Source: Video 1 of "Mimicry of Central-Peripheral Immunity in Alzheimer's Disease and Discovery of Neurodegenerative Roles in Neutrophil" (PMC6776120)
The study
The authors build a microfluidic model of the Alzheimer's disease brain to study the crosstalk between human microglia (brain immune cells) and human neutrophils (blood immune cells). A central compartment stands for brain tissue and a surrounding annular compartment for the bloodstream. They are joined by narrow microchannels (10 µm wide, 5 µm high, 500 µm long) that act as a mechanical barrier.

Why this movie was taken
It is one of two movies of the condition with soluble amyloid-beta (Abeta42, 22 nM); a third shows microglia without it. SV40-immortalized adult human microglia, membrane-dyed red (PKH26), were cultured with Abeta in the central compartment (right, by dye colour). Neutrophils freshly isolated from healthy donors' blood, membrane-dyed green (PKH67), were then loaded in the annular compartment (left). The parallel horizontal lines in the middle are the microchannels. Fluorescence is overlaid on a transmitted-light image. The printed clock runs from 0 to 119 min over about 41 frames, roughly 3 min apart (the methods state 15 min intervals, so the interval is unsure). Scale bar 20 µm. The microglia number in this device is not stated.

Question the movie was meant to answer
How do neutrophils behave, in position, movement and shape, when Abeta-treated microglia are on the other side of the channels?

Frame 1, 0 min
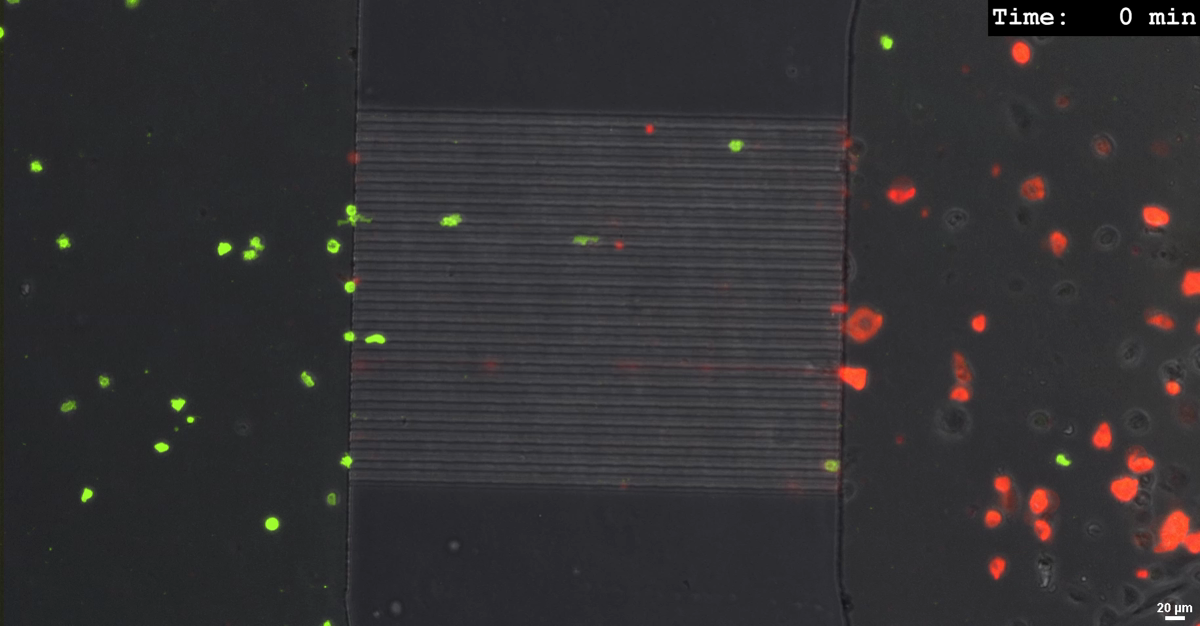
Two human immune cell types share this device, separated by a barrier that neutrophils must crawl through. PKH26-labelled microglia occupy the brain-side compartment with soluble Abeta, and PKH67-labelled neutrophils have been loaded on the blood side. In other work, Abeta-activated microglia secrete chemoattractants such as CXCL8. Neutrophils sense such gradients through G-protein-coupled receptors, pushing out an actin-rich front while myosin contracts the rear. The channels are only 5 µm high, so a neutrophil has to flatten to pass. The experiment asks whether neutrophils cross toward these microglia, and how they move and change shape once there.

Recruitment seems already under way at clock 0. Many neutrophils are still scattered on the blood side, but several sit at the channel mouths, about four are inside channels, some of them stretched along the axis, and one is at the brain-side exit. Two are already in the microglial compartment, one of them bent and irregular in shape, as a crawling cell would be. Loading flow could have carried some in, so a single frame cannot prove chemotaxis. The microglia are mostly compact, with few visible processes. The round unlabelled cells among them are probably poorly stained or dying microglia.

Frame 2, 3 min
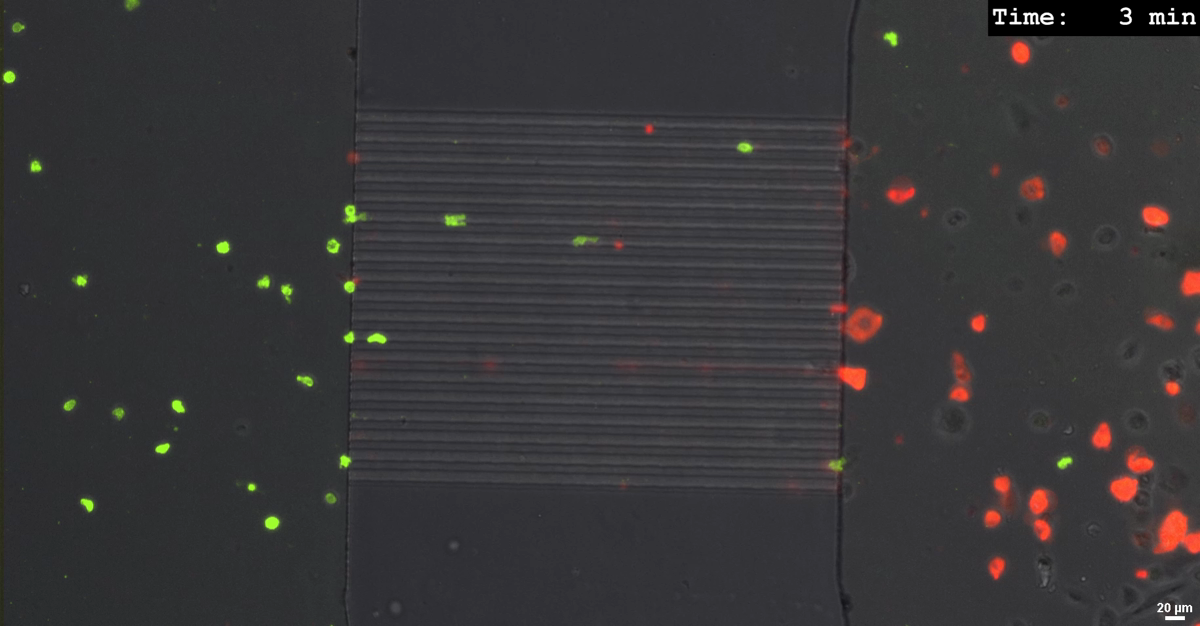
Two kinds of neutrophil movement separate here. On the blood side, several cells shift about 35-45 µm, all in roughly the same direction, more along the barrier than toward it, and the former close pair comes apart on the way. Others nearby barely move. A shared heading among some cells, with neighbours staying put, looks more like residual flow carrying loosely attached neutrophils past adherent ones than like chemotaxis, although crawling at roughly 12-15 µm/min is possible for a neutrophil. Their ruffled outlines, and the tapered tail on one cell near the channels, suggest active cortical actin and some polarization.

Inside the barrier, progress is slower. The leading neutrophil advances about 10 µm toward the microglia, and the one at the exit edges into the opening, while the others hardly move. Confinement may slow them, or they may be pausing. The two neutrophils already across change shape but travel little, and the microglia stay in place. Directed recruitment remains unproven.

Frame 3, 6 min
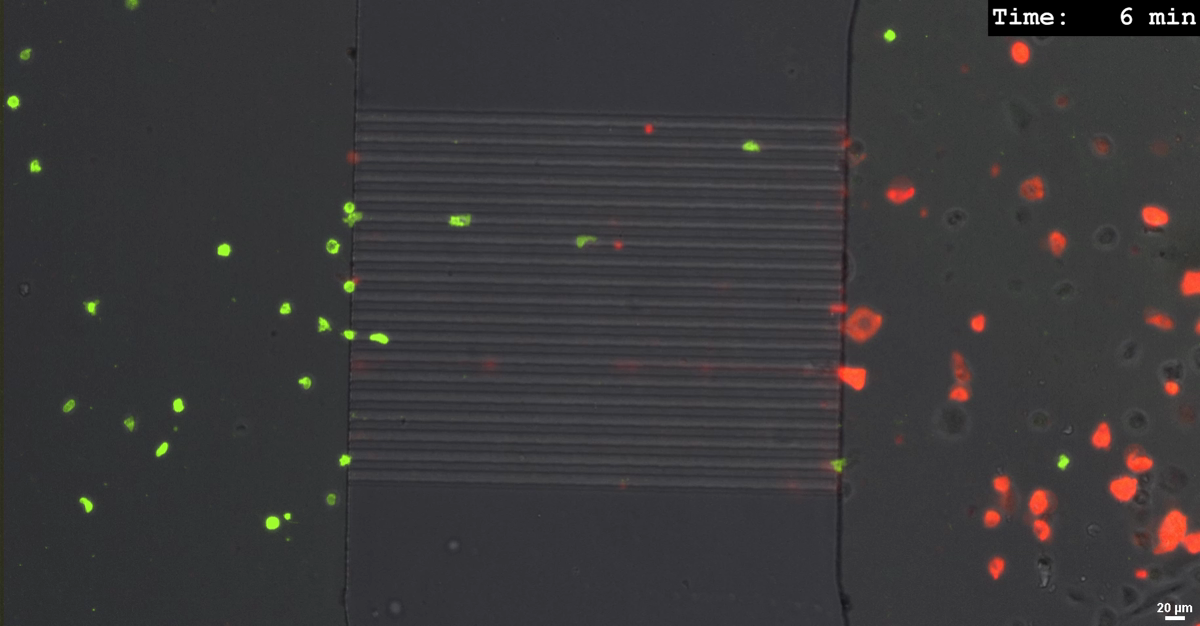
Flow now looks the stronger explanation for the fast movement on the blood side. The same subset of neutrophils drifts on, about 15-50 µm in 3 min and still largely along the barrier, while neighbouring cells stay put. A small labelled body, probably a cell fragment and unlikely to crawl, travels nearly 50 µm on a similar heading. Carriers closer to the channels veer more toward them, and one ruffled neutrophil is now near the mouths. Flow leaking into the channels could do that, though an attractant gradient could add to it.

Changes in shape are better evidence of the cells' own activity. Stationary neutrophils remodel their outlines, and one near the barrier shortens its body but keeps a tail, which suggests actin and myosin at work without net travel. In the channels, two neutrophils creep only about 5-7 µm toward the microglia, and another turns from ragged to a compact, bent form almost in place. The two already across round up, and no new cell crosses.

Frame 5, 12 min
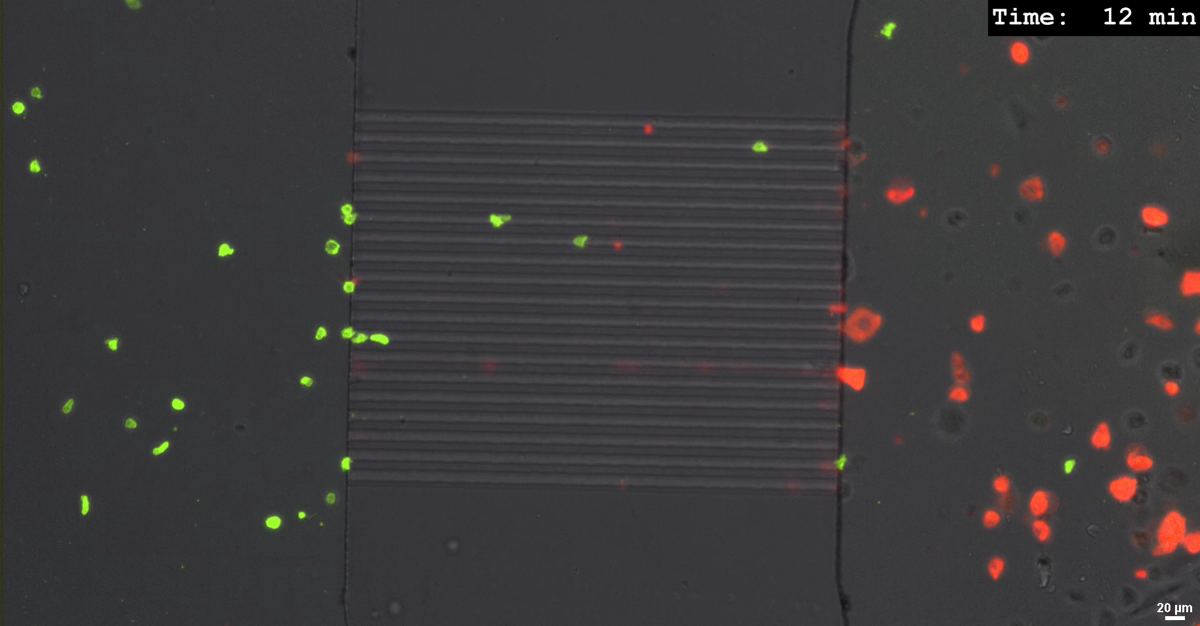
Active migration through the barrier is now better supported. One neutrophil advances about 40 µm toward the microglia in 6 min, faster in the second half, and turns from ragged into a bulky body with a thin extension ahead, probably an actin-driven front. In separate channels, the leading cell gains only about 10 µm and the bent one compacts without advancing. Confinement alone therefore cannot explain the earlier slowness, and uniform flow fits poorly, though flow may differ between channels.

At one entrance neutrophils converge. A cell from the blood side joins the one at the mouth, then one of the pair enters behind a stationary, elongated neutrophil, and another approaches. An attractant leaking from that channel, local flow, or relay signals such as LTB4, known to recruit neutrophils elsewhere, could produce this queue.

On the blood side, the shared drift persists. Beyond the barrier, one neutrophil becomes irregular and the other shifts about 8 µm; microglia stay put, and no new cell crosses.

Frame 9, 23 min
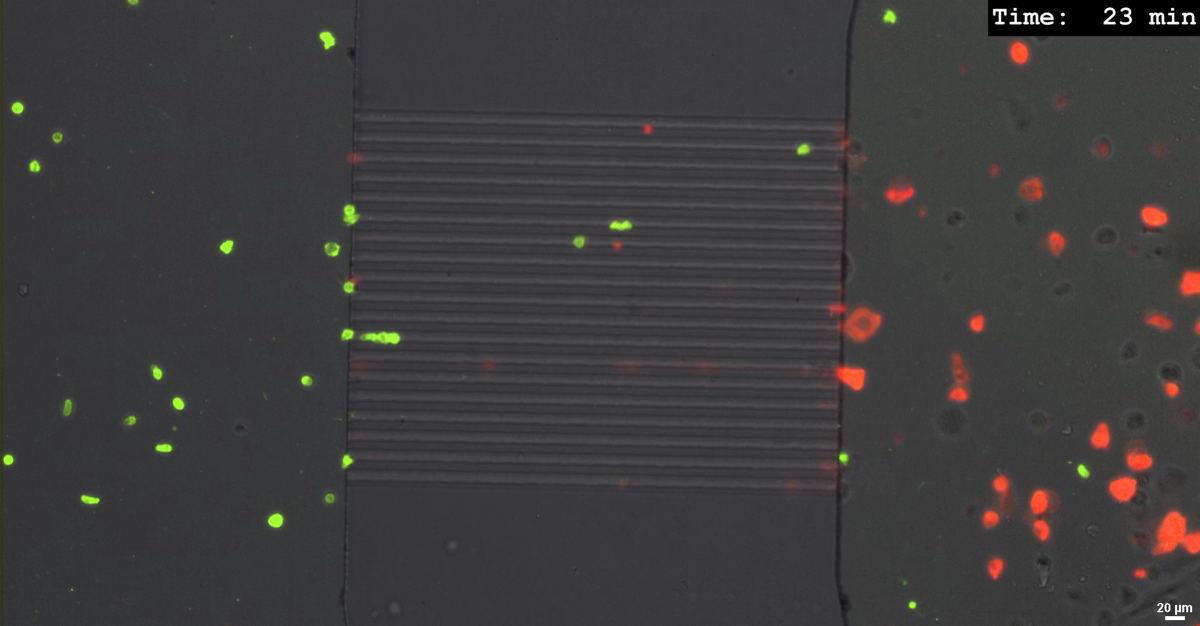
Neutrophils advance through the barrier in bursts, by crawling, fluid push or both. The cell that was speeding up slows to about 7-15 µm per 3 min, then lunges about 60 µm and another 40 µm, ending about halfway across and stretched along the channel. At 13-20 µm/min these lunges are within reach of crawling neutrophils. The outline remodels throughout, and the dimmer neutrophil in a neighbouring channel does not move as it is passed. This could be an actomyosin motor that stalls and restarts, or a pressure pulse in one channel. The leading cell gains about 45 µm more steadily.

At the crowded entrance, the approaching neutrophil slips past the cell at the mouth and enters, making a tight train of three. The train's front hardly moves until the third has joined, then gains about 10 µm. Contact, pushing or a local relay signal may be involved; the timing alone cannot tell.

Past the barrier, one neutrophil elongates and moves about 15 µm further among the largely stationary microglia, without clear contact. Drifting fragments there suggest flow on that side too. The neutrophil at the exit, straddling the opening at 12 min, eases out and rounds up at the edge of the microglial compartment, so one slow crossing is completed here.

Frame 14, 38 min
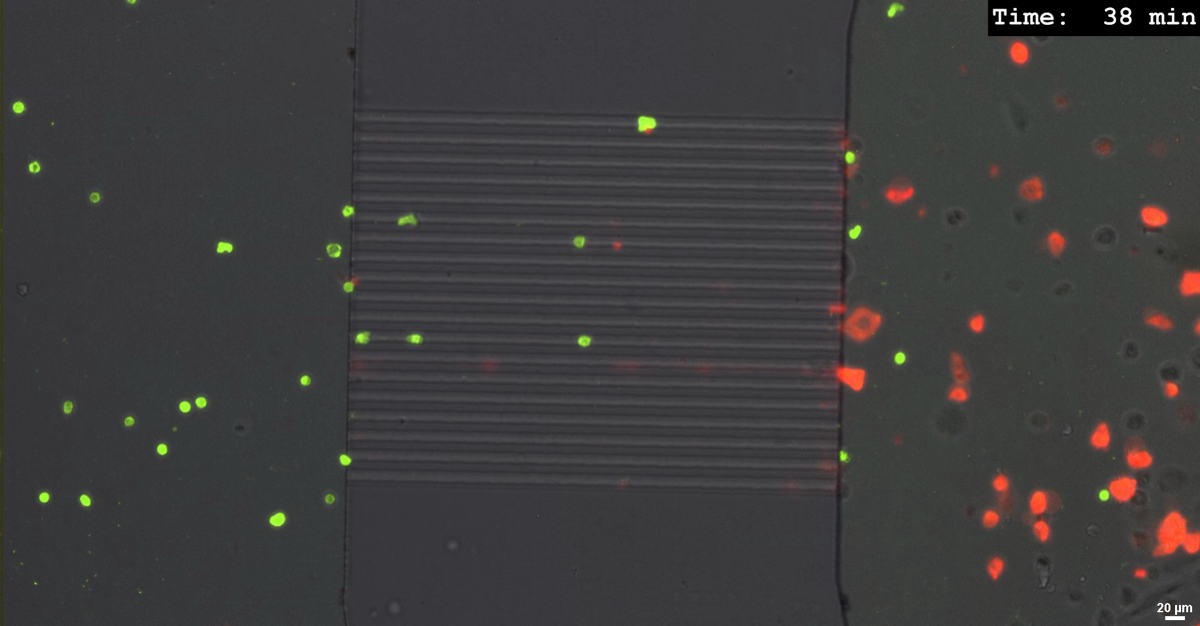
The barrier gives way now: three neutrophils reach the brain side, but flow probably helped. The stretched mid-channel cell runs about 175 µm in 3 min and is out by 29 min. Once the train separates, its front cell apparently covers nearly 400 µm in 3 min, by the printed clock far beyond crawling: in other confined channels human neutrophils averaged about 27 µm/min toward LTB4 and 3 µm/min toward CXCL8 (PMC5789854). A PKH26-labelled fragment also leaves another mouth and reappears about 270 µm along that channel, which argues for flow toward the microglia.

Other neutrophils move at crawling pace. The train's second cell advances steadily at about 13-18 µm/min while its follower lags, so flow is not the only influence. From 26 min the follower leaves a faint PKH67-labelled thread between itself and the mouth, probably drawn-out membrane from a rear that still sticks. The mouth cell then enters behind them, and one of a waiting pair squeezes into another channel. A lobed cell, or cluster, rushes down the outermost channel to a labelled fragment there.

One earlier arrival rounds up just short of a microglial cell, with a narrow gap still between them. The microglia stay put.

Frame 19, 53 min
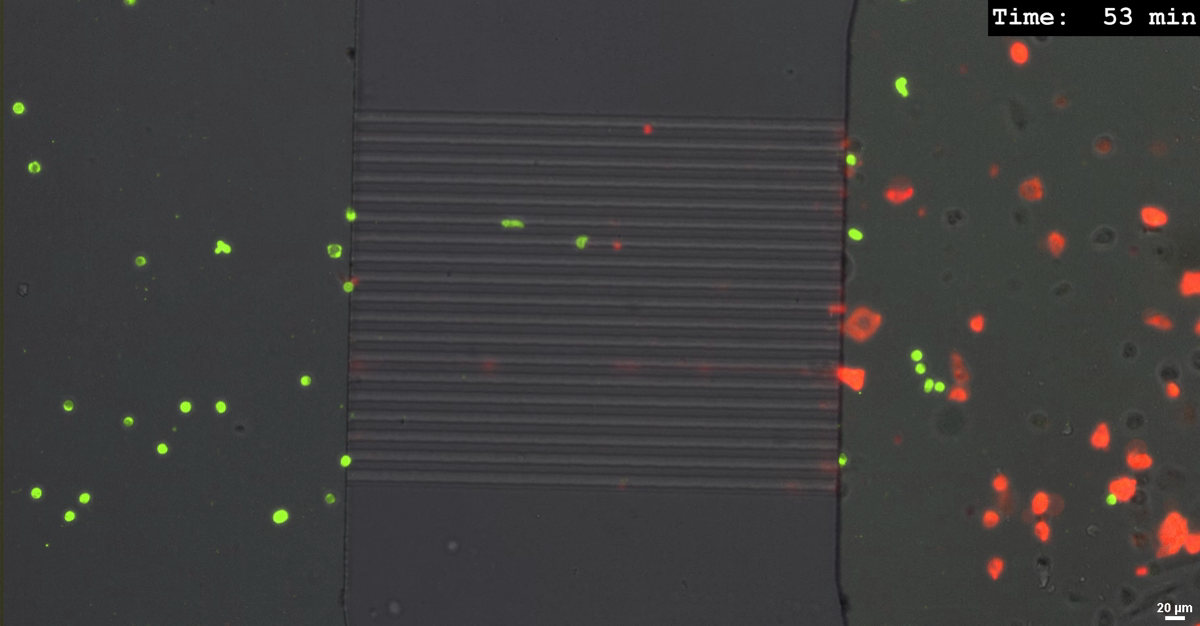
The crowded channel empties: its remaining three neutrophils reach the brain side by 44 min. The second cell covers about 285 µm in 3 min, then the two behind it about 400-470 µm, still too fast for ordinary crawling. Each neutrophil probably plugs the channel, so flow may surge when one leaves. The lobed body in the outermost channel leaves its microglial fragment behind, stretches, and emerges by 50 min as an apparent multi-cell cluster.

Once out, the train's cells slow to crawling pace, about 13 µm/min just past the exit and 9 µm/min or less later, and gather with the earlier arrival into a loose line of four. Neutrophils elsewhere swarm through LTB4 relay, but sharing an exit stream could also group them. Another neutrophil jumps about 80 µm along its channel, then elongates and creeps, while its dim neighbour stays stalled.

The neutrophil beside the microglial cell closes the remaining gap by 41 min and then shifts a few micrometres along its edge. Contact is now plausible, and the rounded shape suggests settling rather than crawling. Signalling between them is not shown. Blood-side drift continues.

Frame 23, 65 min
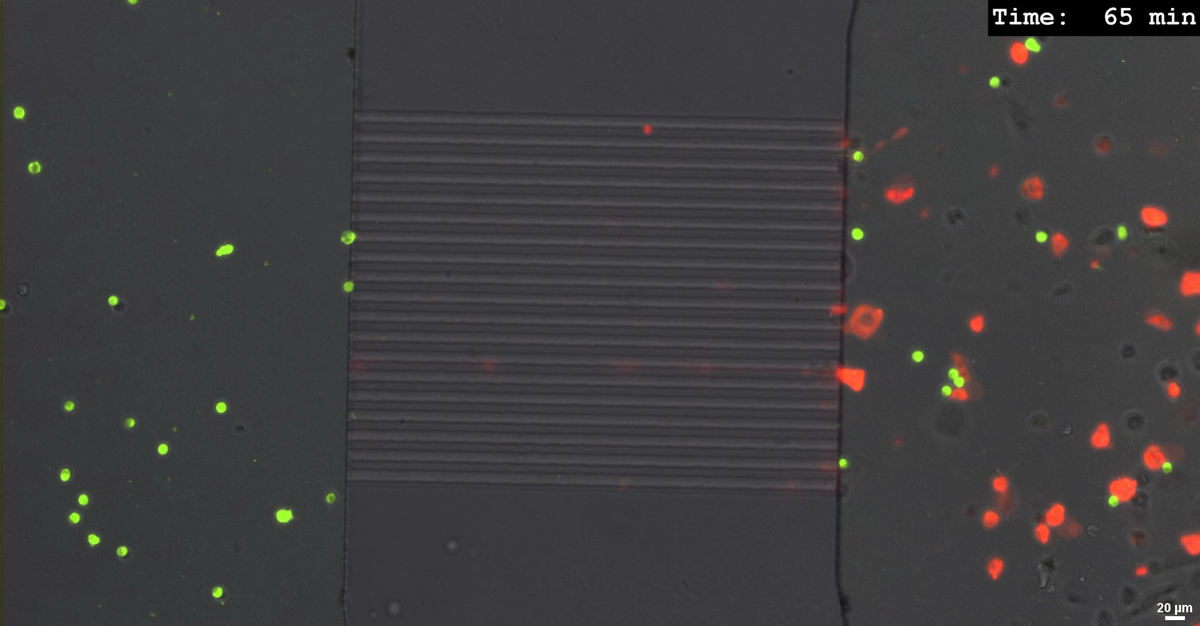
The last neutrophils leave the channels, and two modes of motion separate more clearly: fast transit, probably driven by fluid, and slow local movement near microglia. The stretched cell covers about 110 µm, then exits by 59 min; a neutrophil waiting at that channel's mouth apparently follows by 62 min, roughly 500 µm in 3 min, far too fast for crawling. By 65 min the stalled dim neutrophil and the microglial fragment ahead of it are also gone.

That last step looks like a flow surge. Several microglia are pushed about 12-20 µm away from the barrier, part of a microglial cluster disappears, and a PKH26-labelled strand streams out beside one exit. In the paper's second Abeta movie the channels also empty between 62 and 65 min on its clock, so the event may be device-wide. The neutrophil cluster from the outermost channel jumps about 90 µm, apparently loses a cell, and lodges against a microglial cell. Another neutrophil stops beside a displaced one. Such proximity therefore need not mean attraction.

Better evidence for local interaction is the loose line of four: three move about 15-35 µm in 12 min, mostly before the surge, and two now overlap a weakly labelled microglial cell, while the fourth stays put. Crawling toward a microglial signal or adhesion could explain this, though drift against an obstacle could too.

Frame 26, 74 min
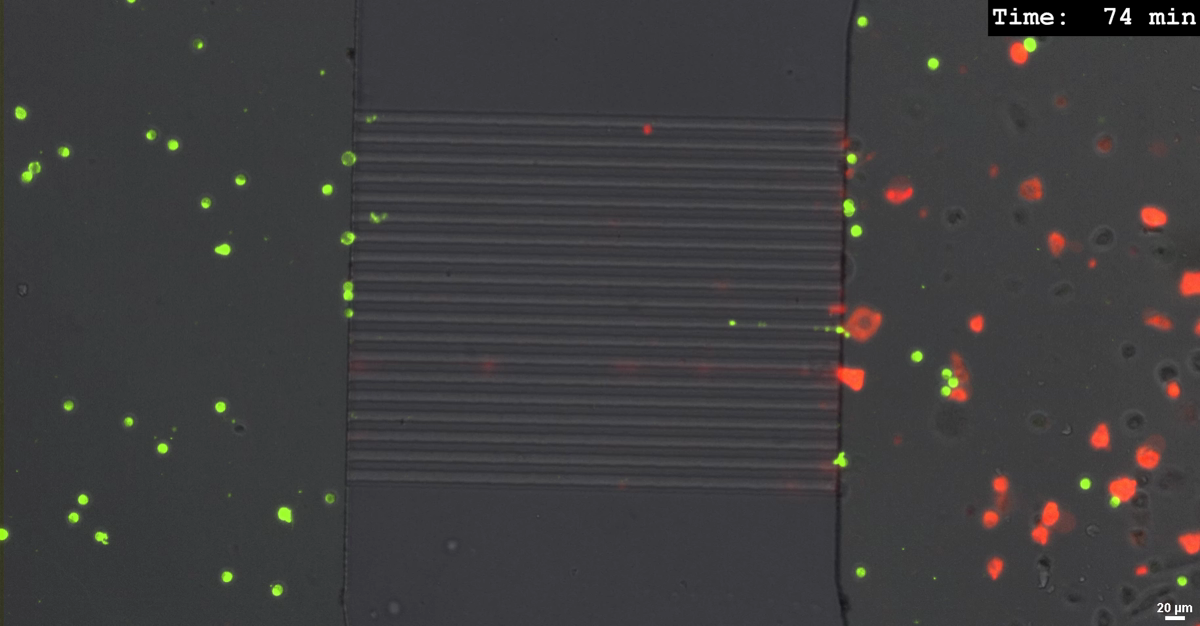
A second wave of neutrophils reaches the barrier, so the channels emptying by 65 min was a pause, not the end of arrival. By 68 min new cells have appeared on the blood side, and more then gather at the mouths. Arrival this abrupt suggests renewed flow. Two dim, irregular PKH67-labelled bodies are now wedged just inside channels and do not advance. They carry only about half and a quarter of a whole cell's label, so they are probably torn neutrophils or pieces of them. On the brain side, one exit gains a pair, and the rounded neutrophil at the far exit becomes lobed, either by extending protrusions or by joining other material.

In a middle channel, a string of small PKH67-labelled bodies appears behind the exit and lengthens to about 100 µm, because its rear pieces slide about 50 µm back toward the blood side by 71 min. Backflow in that channel or tension in a tether could pull them. They are probably membrane shed or torn from a squeezed neutrophil; nothing here identifies them as extracellular traps.

Contact with microglia proves variable. Three neutrophils by lightly labelled material stay clustered, one stays beside a larger microglial cell, and the former cluster stays against another, which suggests adhesion. Several others near microglia are gone by 68 min. One displaced microglial cell eases back about 7 µm toward its old place.

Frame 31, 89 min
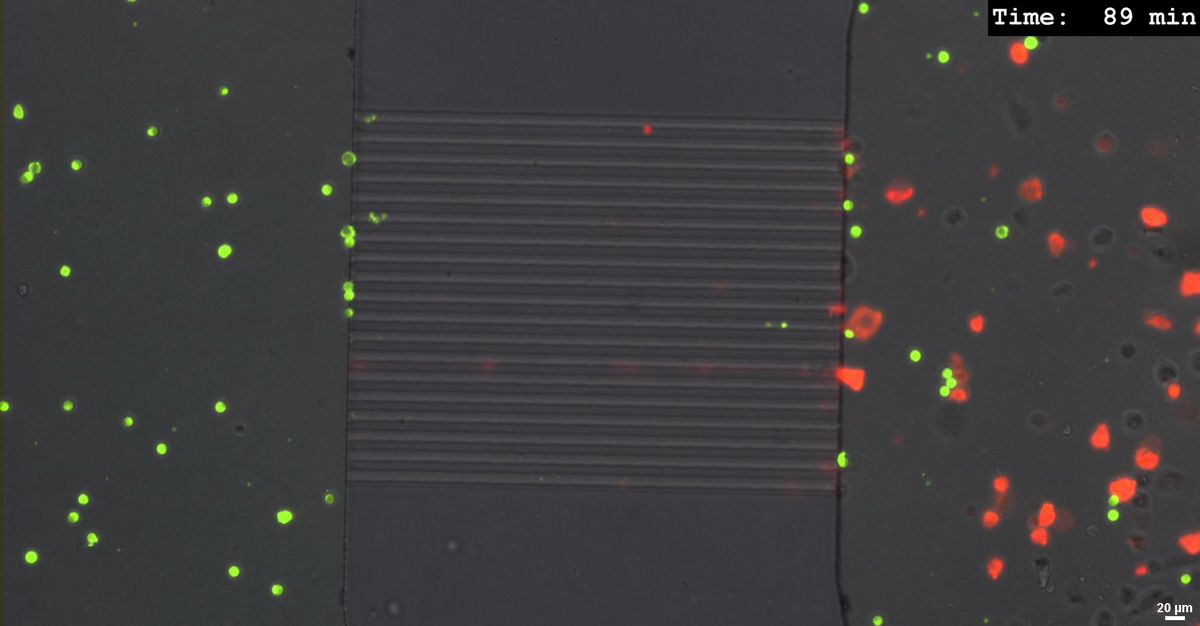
The renewed flow seems to be dying down, and neutrophil traffic through the barrier pauses with it. Drifting neutrophils slow in step on both sides: on the blood side one goes from about 35 µm per 3 min to a stop by about 83 min, and another fades from about 35 to 8 µm per 3 min. One drifter reaches a channel mouth by 83 min but does not enter, and the two torn-looking bodies wedged just inside stay put.

On the brain side, one of the pair at an exit apparently leaves, covering about 80 µm by 77 min, then 26 falling to 12 µm per 3 min. It ends in open space between microglia, so its path looks more like fading drift than homing.

The string of PKH67-labelled pieces breaks up. Most have left the channel by 77 min, and the brightest of the two remaining has apparently jumped about 65 µm toward the microglia, past its dimmer partner. It then slides back about 14 µm toward that partner, perhaps by recoil of a membrane tether between them.

Near a large microglial cell, a passing neutrophil swings around the one already held there and stops a few micrometres from it. Loose adhesion or a local signal could explain this, though weakening flow would also let it settle.

